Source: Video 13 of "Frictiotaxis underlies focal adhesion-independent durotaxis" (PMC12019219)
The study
The authors put Walker 256 carcinosarcoma cells (a non-adherent subline that moves without focal adhesions) into narrow microchannels and test how the stiffness and friction of the surroundings affect their migration.

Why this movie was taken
It belongs to the experiments in which stiffness is uniform and only surface friction is varied. Glass and PDMS microchannels were micropatterned with BSA (used as the higher-friction coating) and PEG (lower-friction coating), either uniform or as gradients; several gradients follow one another along a channel. Medium is serum-free. Two horizontal channels are stacked, on a grey transmitted-light image. In the matching figure cells carry a nuclear marker and the membrane is pseudocoloured; the movie's colours are not explained in its caption. Not stated: whether the two panels are uniform versus graded friction, which is which, and which way a gradient runs. Stated movie length 98 min, 154 frames; no clock seen in the first and last frames. Scale bar 50 µm.

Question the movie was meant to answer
How do the cells move along channels patterned with PEG and BSA, and does the pattern make any difference?

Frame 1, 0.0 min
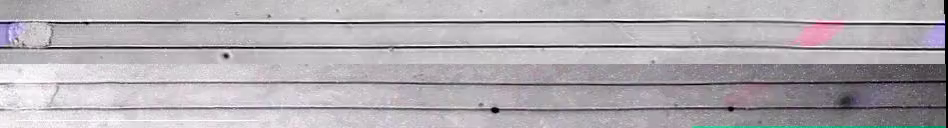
Walker 256 carcinosarcoma cells crawl without focal adhesions. Earlier work on this subline showed that confined cells polarise, with myosin II contracting the actin cortex and drawing it from front to rear. Nonspecific friction between that flowing surface and the channel walls turns the flow into forward thrust. If the walls are too slippery, the cortex flows but the cell slips in place. Here stiffness is held constant while BSA and PEG coatings set how firmly the walls grip the cortex, so the experiment asks whether friction alone alters a cell's speed, persistence or direction.

At the start, one cell sits near the same end of each channel, with a long stretch of empty channel beside it. The upper cell plugs its channel, pressed against both side walls, which gives its cortex the wall contact this propulsion needs. Its granular body ends in a ragged, uneven margin facing the open channel, possibly small blebs. The lower cell is faint, recognisable mainly by its curved edge on that same side. A single frame cannot show whether either cell is polarised or moving. The coloured patches in empty channel are the two cells' own marker signal, misplaced by an image-encoding fault in this first frame, so they mark neither coating nor other cells, and which way friction changes remains unknown.

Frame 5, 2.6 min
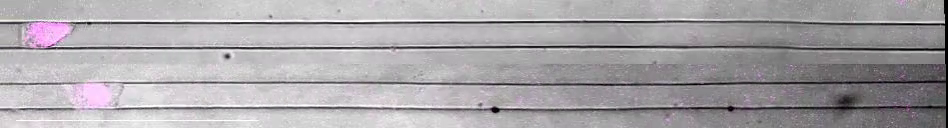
Both cells are now polarised and moving the same way, into the open channel, but at different speeds. The lower cell advances steadily: its leading edge and the marked region, probably its nucleus, travel together at about 5 µm/min, with a clear cap of cytoplasm kept ahead of the nucleus and granular cytoplasm behind. Such uniform translocation fits a sustained rearward cortical flow gripping the walls, though the flow itself is not visible here. The upper cell is slower. Its front gains roughly 4 to 5 µm and its rear only about half that, so it lengthens, and its blunt front becomes an oblique taper leaning along one wall. Its marked region lies right behind that front, with the clear and granular cytoplasm at the rear, the opposite of the lower cell's clear leading cap. It probably is still establishing its polarity, extending its front before the rear fully follows.

Different wall friction could explain the gap in speed, but so could differences in contractility between two cells.

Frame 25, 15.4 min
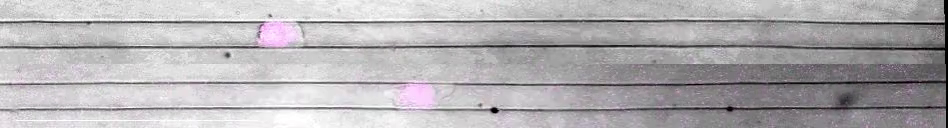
The two cells now behave differently. The lower cell holds a nearly constant speed, while the upper cell speeds up and then brakes. The lower cell covers about 66 µm at roughly 4.6 to 5.7 µm/min, as expected if cortical flow and wall grip stay balanced. Its thin leading cap keeps changing shape, at times slanting across the channel, without slowing the marked region behind.

The upper cell first stretches, with a lobed, granular rear trailing its forward-lying marked region. It then pulls that rear in and accelerates to nearly 6 µm/min around 7 to 9 min, supporting the idea that it was still establishing polarity. Over the same few minutes the lobed rear flattens and a clear cap opens ahead of the marked region, so its interior rearranges while it is already running fast. It then drops below 2 µm/min by the end. During braking it keeps its front-rear orientation, compact length and wall contact, so it has probably lost thrust or met more resistance rather than repolarised.

A change in friction along the channel could do this, but so could fluctuating contractility. Speed changes recurring at regular positions would favour the pattern.

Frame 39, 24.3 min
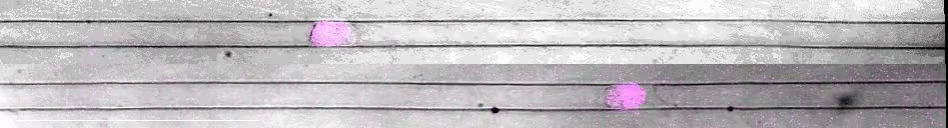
The upper cell keeps losing speed while the lower cell keeps its pace, so the gap between them widens. The lower cell moves another 43 µm or so at about 4.8 µm/min, with only brief fluctuations. Its thin cap still changes shape ahead of the marked region, so protrusion and rear advance remain coupled.

The upper cell's rear moves only about 11 µm, slowing from roughly 2 to 0.6 µm/min. Its front slows with it, so the cell stays about the same length and still spans its channel. This argues against a stuck rear, which should stretch the cell. A narrow rim of clear cytoplasm stays ahead of the marked region almost throughout, looking thinnest only in the last, noisy frame, so the cell has not clearly lost its leading protrusion.

Such a gradual decline is what entry into a progressively slipperier region could produce, but a slow loss of contractility would look similar. Slip would leave the cortex flowing beneath a stalling cell, and that flow cannot be seen here. The lower cell's steadiness suits uniform grip, without proving it.

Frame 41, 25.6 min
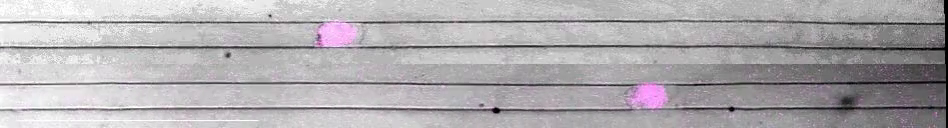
The upper cell has not stalled: it creeps forward again, by about 1.2 µm at its rear and slightly more at its front. That is roughly 1 µm/min, compared with 0.6 before, and most of the rear's advance comes in the first half of the interval. A narrow rim of clear cytoplasm remains ahead of the marked region, so the cell is still protruding on its leading side. It still has its front and rear, and probably produces thrust in small, fluctuating steps, through either uneven contractility or intermittent grip. The gain is too small to call recovery.

The lower cell moves about 4.5 µm, near 3.5 µm/min, somewhat below its earlier average. Its marked region and thin leading cap still travel together, so it remains polarised and coupled. This dip is too brief to link to the coating; a continued decline would weaken the case for uniform grip in its channel.

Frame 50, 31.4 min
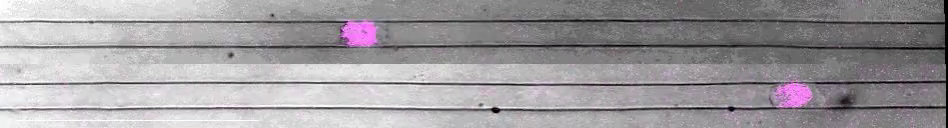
The lower cell stays a persistent migrator, while the upper cell settles into a slow creep. The lower cell advances about 30 µm at roughly 5 µm/min, so the dip I noted earlier was a brief fluctuation. Its marked region still travels with a thin, changing cap of clear cytoplasm ahead, so front and rear remain coupled. After roughly 150 µm with no lasting slowdown, its channel probably provides adequate grip throughout, though a cell can also hold its speed across modest friction changes.

The upper cell moves only about 5 µm, near 0.8 µm/min, with front and rear advancing almost equally. Its clear front rim persists and rounds up around 28 to 29.5 min, possibly as a bleb. The cell therefore stays polarised and keeps protruding, but gains little ground from it. Weak grip with cortical slip fits this, as does low contractility; without visible cortical flow, the two cannot be separated.

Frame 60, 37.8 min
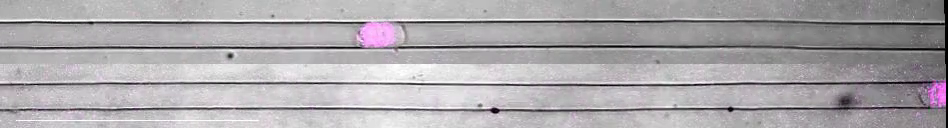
The lower cell completes its run without losing drive, while the upper cell stays polarised but gains less ground than before. The lower cell moves at roughly 5 µm/min until its front leaves the field, its marked region still carried within a compact body that has thin clear cytoplasm around it. It has now crossed about 180 µm without braking, so if its channel does contain successive friction changes, they are too weak to alter its speed visibly. Uniform adequate grip remains the simpler explanation.

The upper cell gains only about 3 to 4 µm, averaging near 0.5 µm/min. It creeps at almost 1 µm/min around 33 to 34.6 min, then slows to about 0.4. Its front cap stays rounded, about 2 µm deep by the end, although sharper contrast also makes it easier to see. Protrusion therefore has not failed and the cell has not reversed. It probably converts little contraction into thrust, through slip or low contractility.

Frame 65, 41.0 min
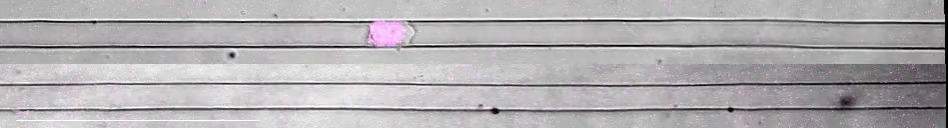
The upper cell stays polarised but moves in fits and starts, nearly pausing and then lurching forward. From 37.8 to 40.4 min its rear gains well under 1 µm. In the last 0.6 min, front and rear both advance about 1 µm, briefly near 2 µm/min, and the rounded clear cap sharpens into a point. Because the whole body shifts with the marked region, this is real translocation and not just a new protrusion. Probably the cortex gripped the walls again for a moment, or contractility pulsed. Sporadic steps fit weak, intermittent force transmission, which adds to the case against a failed motor or lost polarity. A single step, though, cannot tell recovery from fluctuation, or a friction change from a contractility change.

The lower cell leaves the field by 39.1 min, its rounded rear still advancing at about 5 µm/min just beforehand. It kept its drive as far as it could be followed, and its channel is now empty.

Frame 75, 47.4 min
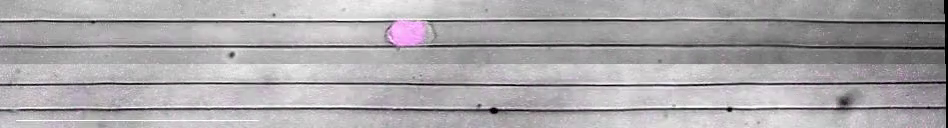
The upper cell carries its lurch on for one more step, lapses back into a near-pause and then gradually picks up speed, so the step at 41 min was a fluctuation rather than the start of recovery. Front and rear advance almost another 1 µm by 41.6 min. Until about 44 min the rear then creeps at only about 0.2 µm/min and the front slightly faster, and the pointed cap flattens into a blunt, rounded rim. From 44 to 47.4 min, front and rear both advance at roughly 0.9 µm/min. The marked region, probably the nucleus, travels with them, and cell length hardly changes, so force again moves the whole body.

The cell still spans its channel, with clear rims now at both ends. The pick-up lasts over 3 min, longer than the earlier lurch of just over a minute, and could reflect a gradual return of grip as the cell enters a higher-friction stretch. Rising contractility would look the same, and this speed only matches its earlier creeping peaks. The lower channel stays empty, so no direct comparison remains.

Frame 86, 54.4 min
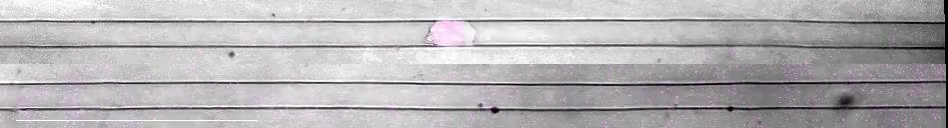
The upper cell keeps regaining speed, now beyond its earlier creeping peaks, so the pick-up I treated cautiously looks like a real, if partial, recovery. Its rear advances about 8 µm, averaging 1.1 µm/min, and its front gains about the same. The recovery is uneven: roughly 0.5 µm/min at first, about 1.4 by 51 min, a brief lull near 51.5 min, then about 1.5 to 1.9 at the end. The marked region travels with the body; its paling in the last frame accompanies a brighter background and is probably not biological.

The cell stays compact and spans its channel, while its blunt front extends into a taper and its rear slants. Force therefore reaches the whole body rather than just stretching the front. A slow decline followed by a slow recovery is what crossing a low-friction stretch into a grippier one could produce, which modestly strengthens the friction explanation. A slow cycle in contractility remains possible, and the speed is still far below the early 6 µm/min.

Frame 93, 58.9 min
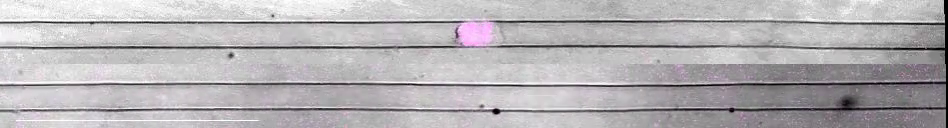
The upper cell keeps the thrust it regained but stops accelerating, so its recovery has levelled off for now. Front and rear both advance about 6 µm, averaging 1.3 to 1.4 µm/min. The cell starts near 1.6 µm/min, eases to about 1.0 to 1.2 from 55.7 to 58.3 min, then picks up again in the last step. Its marked region is bright again while the body stays compact, supporting the view that the earlier paling was an imaging effect.

The slanted rear rounds up by about 56 min, and the clear cap ahead of the marked region deepens slightly, so the rear keeps pace while the cell still protrudes. This coupling suggests that contraction is moving the whole body.

A modest, sustained speed could mean that the walls grip better than in the stretch where it nearly stopped, but partly restored contractility would look the same. A smooth rise in friction need not give smooth acceleration if force output fluctuates. The lower channel remains empty.

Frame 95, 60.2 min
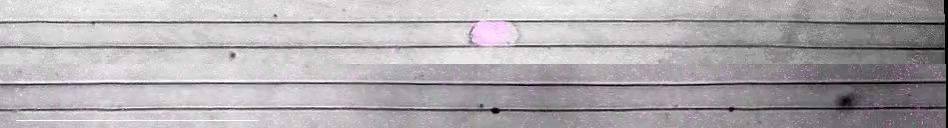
The upper cell accelerates again, so the levelling-off I described in the last note was a pause within a longer recovery. Allowing for a slight drift of the field, its rear advances a little over 2 µm and its front about 3 µm, roughly 1.8 and 2.4 µm/min. Both steps are similarly fast, unlike the isolated lurch at 41 min, and this is the cell's quickest sustained movement since it braked.

The front gains slightly more than the rear, so the cell lengthens a little and carries a smooth, rounded clear cap ahead of the marked region. That region moves with the body, so protrusion is slightly leading whole-cell translocation rather than replacing it.

The cortex is probably passing more of its contraction to the walls, as expected if grip keeps rising along the channel, although stronger contractility would look the same. Two steps are too few to establish a new speed.

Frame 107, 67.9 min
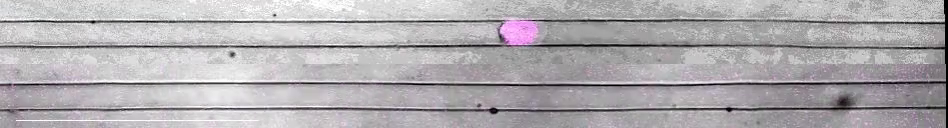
The upper cell loses its regained speed, nearly stops and then starts moving again, so its recovery was another burst rather than a lasting return of thrust. It holds about 1.5 µm/min until 62.8 min, then slows to under 0.3 µm/min from about 64 to 66.6 min. In the last step its rear advances about 1 µm, and its front somewhat less. Overall it gains roughly 6 µm.

Front and rear brake together, and the clear cap stays ahead of the marked region through the pause. The cell therefore keeps its polarity and is not held by a stuck rear. The rear's slightly larger final step shortens the body, probably as rear contraction briefly outpaces protrusion; the cap is harder to see in that darker frame.

This weakens my suggestion that grip was rising steadily along the channel. Fluctuating contractility could explain the cycle, as could uneven wall friction; the lower channel stays empty.

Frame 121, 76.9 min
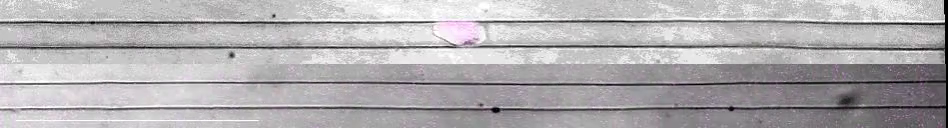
The upper cell reverses polarity and runs back along its channel, its first real reversal. Until about 72.4 min it stalls, moving no further than the field drifts. Its old rear then becomes a front, tapering obliquely along one wall, and leads the cell back about 13 µm. Speed rises from roughly 2 to 3.5 µm/min, its fastest since the early braking. The marked region and the former front follow, so the whole body moves, and the old clear cap persists as the trailing end. Dark granules that sat within about 1 µm of the old rear during the stall lie some 6 µm behind the new front by 76.9 min, close to the new rear.

Probably the cortical flow has reorganised, with myosin contraction now strongest at the former front. The granules' shift toward the new rear fits that, though they do not report the cortex directly; in this study's other recordings, myosin and actin switch to the opposite pole when Walker cells turn. The cell retraces ground it had crossed outward at only 1 to 2 µm/min, so local friction alone cannot set its speed. This argues against my earlier suggestion of steadily rising grip ahead. Return toward a grippier stretch would fit a directional friction bias, but spontaneous repolarisation with a contractility burst remains possible.

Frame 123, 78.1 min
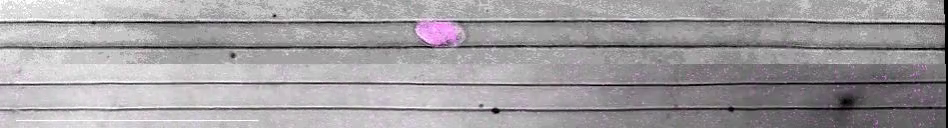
The upper cell keeps running back along its channel at about 3 µm/min, so the reversal is a sustained run rather than a recoil after the stall. Its new leading and trailing ends each travel about 4 µm and its length hardly changes, as expected if one coordinated cortical flow is driving the whole body, though that flow is not visible.

The oblique front rounds into a blunter oval, so fast movement does not require the taper. The marked region, probably the nucleus, lies close to the leading edge, while the old clear cap and the dark granules trail behind. The cell had the same arrangement during its opening run, before a clear leading cap formed at about 7 to 10 min. The layout is therefore not simply a leftover from outward travel; a forward nucleus with granular cytoplasm behind may be typical of this cell as it starts a run.

Speed is steady and slightly below the 3.5 µm/min peak. The cell still outpaces its outward passage here, so renewed contractility or direction-dependent force transmission remains likelier than local friction alone. The lower channel stays empty.

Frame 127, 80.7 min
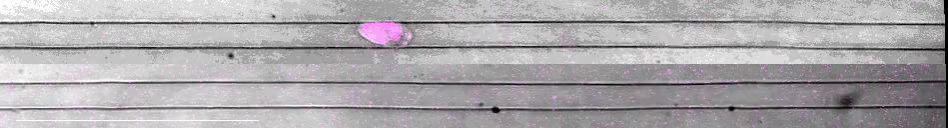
The upper cell accelerates in its new direction and again moves about as fast as it did before its early braking. It travels about 11 µm, dipping near 3 µm/min around 79 min and then reaching roughly 5 µm/min, so the steady speed in my last note did not last. Front and rear cover almost the same distance, with the rear catching up in the final step, which suggests that contraction is pulling the trailing end along effectively.

The front sharpens back into an oblique taper along one wall. The marked region stays close behind that edge and draws away from a granular, lobed trailing cap, probably rear cytoplasm squeezed by myosin contraction, perhaps with blebs.

By my running distances, the cell is now recrossing the stretch where it crept outward at 1 µm/min or less. Low grip there cannot by itself explain that near-stall. Stronger contractility or a direction-dependent effect of a friction gradient remains possible; one cell cannot separate them.

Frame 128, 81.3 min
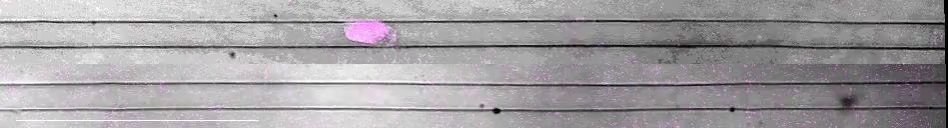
The upper cell sustains the fast run it built up in the last note. Over about 0.6 min, corrected for a small drift of the field, its leading edge advances roughly 3.4 µm and its trailing edge slightly more, so the cell moves at about 5 to 6 µm/min. This matches or slightly exceeds the latest peak, making that acceleration less likely to be a single lurch. The body shortens a little and the oblique front becomes blunter, as at 78 min, so the taper again seems unnecessary for speed.

The marked region still lies just behind the front. The trailing cap looks smaller and less lobed, probably because rear contraction is drawing it in, although lower contrast here could hide part of it. Thrust is therefore reaching the whole body. Stronger contractility and a directional friction effect both still fit; one brief step cannot separate them. The lower channel remains empty.

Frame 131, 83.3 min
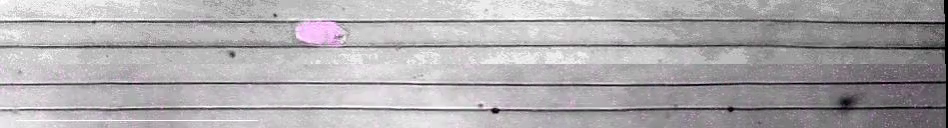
The upper cell has turned its burst into a steady run, as expected if contraction and wall grip stay balanced. It moves about 10 µm farther back along its channel at roughly 5 µm/min, with little variation between steps. Front and rear advance almost equally, so the body keeps its length and force still moves the whole cell.

The front changes from an oblique taper to square and then rounded without any clear change in speed, so thrust does not seem to depend on front shape. The marked region stays just behind that front. A small, ragged clear cap still trails with dark granules near it, as it did at the rear during the cell's opening run.

By my running distances, the cell is recrossing the stretch where it slowed toward its first near-stall, yet its speed shows no matching dip. This further weakens local slipperiness as the sole cause. Stronger contractility or a direction-dependent friction effect remains possible, and the lower channel offers no comparison.

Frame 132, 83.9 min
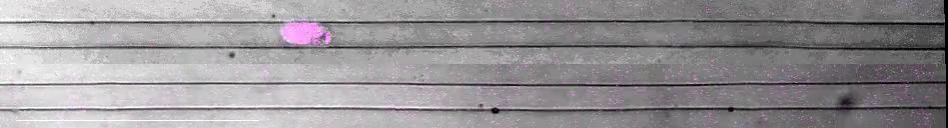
The upper cell keeps up its return run with little change, so contraction and wall grip remain roughly balanced. Allowing for a slight field drift, its front and rear each advance about 3 µm in 0.6 min, or roughly 4.5 to 5 µm/min. That is at the low end of its recent range, and the small difference is too brief to call slowing. The body keeps its length while its front rounds into a smoother oval, again without a clear effect on speed.

The marked region still fills the body up to the leading edge. A small granular lobe trails behind, now partly carrying the marker's signal. This lobe is probably rear cytoplasm being drawn in by contraction, but stronger contrast in this frame could explain the added signal, so it is not good evidence that the nucleus has shifted. The steady pace cannot separate stronger contractility from a direction-dependent friction effect.

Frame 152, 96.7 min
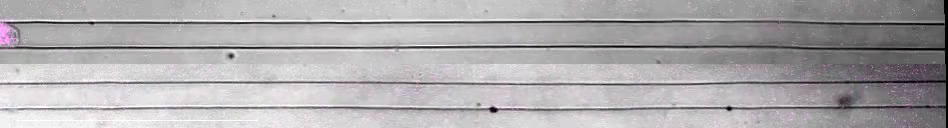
The upper cell completes its reversal as a persistent run, carrying it back past its early outward path until only its trailing end remains in view. Its rear travels about 64 µm, averaging 5 µm/min, first near 5.8 and finally about 4.5. Front and rear stay matched while both can be followed, so contraction probably keeps pulling the whole body along through wall grip.

Clear cytoplasm opens ahead of the marked region, distinctly at 85.8 min and on and off afterwards, sometimes as an oblique taper and sometimes as a rounded cap, while a granular rim still trails. The upper cell's outward run likewise began with the marked region forward and gained a clear leading cap later.

By my running distances, the cell first returns at nearly 6 µm/min over ground where it had braked to about 2 outward. It then recrosses the stretch of its early burst at about the same speed both ways, and finally passes at about 4.5 µm/min where it had barely moved at the start. Local friction alone does not explain that. A return toward better grip fits, as does renewed contractility. The lower cell's uninterrupted crossing is compatible with a difference in patterning, but two cells cannot establish it.

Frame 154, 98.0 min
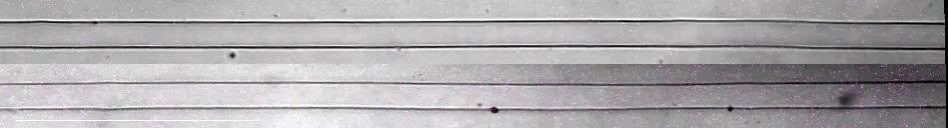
The upper cell leaves the field still on its return run, so the reversal never gave way to another stall or turn while it could be followed. Allowing for slight field drift, its trailing end advances about 2.7 µm by 97.4 min, roughly 4 µm/min, and is gone by 98.0 min. This pace is slightly below its recent average, but one step cannot show slowing. The granular rim stays at the rear, so contraction is probably still drawing the trailing end along.

Both channels are now empty. One cell crossed its channel at about 5 µm/min without turning; the other slowed, crept, reversed and ran back at a similar speed. Braking in one direction and a fast return are what a friction gradient biasing cells toward better grip could produce. The lower channel could then be uniform, or a gradient that its cell climbed from the start. Because the upper cell crossed the same ground at very different speeds, local friction alone is not enough, and spontaneous changes in contractility and polarity remain possible. With one cell per channel and the gradient direction unknown, this movie cannot decide.

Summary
Walker 256 cells move without focal adhesions: in earlier work, myosin contraction drew the cortex rearward, and nonspecific wall friction turned that flow into thrust. Cortical flow is not visible here; the movie shows only the resulting movement. Both cells polarised toward the open channel by 2.6 min. The lower cell kept about 5 µm/min, front and rear coupled, and left the field by 39.1 min. The upper cell reached nearly 6 µm/min around 7–9 min, then braked below 1 µm/min by about 24 min. It crept forward, staying compact and polarised, recovered to about 2 µm/min near 60 min, then stalled. After about 72.4 min its old rear became the front. It ran back, reaching roughly 5 µm/min by 80.7 min, and left the field by 98.0 min. Thrust therefore varied greatly in one cell while its front and rear stayed coupled, probably through changing contractility, wall grip or both. Speeds rest on the stated 50 µm bar, which makes the channel about 5 µm wide, half the width in the study's stiffness movie, and the marked region only about 40% as large in area; if the bar is wrong, absolute speeds change but comparisons within this movie do not.

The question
The movie answers partly. It clearly shows how the cells move: one crosses its channel persistently, while the other brakes, creeps, reverses and runs back (0.0, 31.4, 58.9, 80.7 and 98.0 min). It does not establish that the pattern causes this difference. Slow outward movement followed by a fast return is what a friction gradient favouring the grippier side could produce, with the lower channel uniform or its cell climbing a gradient throughout; the movie's title, frictiotaxis on PEG-BSA gradients, suggests the authors read it as gradient-following. Yet near the same place the upper cell crept at about 0.8 µm/min at 31.4 min and returned at about 5 µm/min just after 81.3 min, so local friction alone is insufficient. Panel identities and gradient direction are unknown, with one cell per channel; the coloured patches in the first frame are misplaced cell signal and do not show the coating.

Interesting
First, speed depended on direction or history: the upper cell recrossed its slow stretch several times faster. This could reflect friction differing between front and rear, or renewed contractility. The observation is secure, its cause uncertain. Imaging myosin and cortical actin flow in many cells, on gradients of both orientations and uniform coatings, would help separate these.

Second, the cell crept and paused for nearly 50 min without losing orientation, then reversed within a few minutes, while dark granules near its old rear ended up near its new one. Polarity may persist when thrust is weak, until a threshold or chance fluctuation flips cortical flow; in zebrafish progenitor cells, contractility fluctuations trigger polarisation and flow feedback maintains it (PMC4328143). I am confident of the sequence, but not the mechanism. Tracking myosin through stalls, or locally activating RhoA at one end, could test this.

Third, both of the upper cell's fast runs began with the marked region, probably the nucleus, close behind the front and granular cytoplasm trailing; clear cytoplasm opened ahead only later (about 7–10 min outward, distinctly at 85.8 min on return). A forward nucleus may accompany the start of a run, but the lower cell kept a clear leading cap whenever it could be seen. Confidence is moderate, because the signal fills most of the body and could be a body mask; separate nuclear and membrane channels would check it.

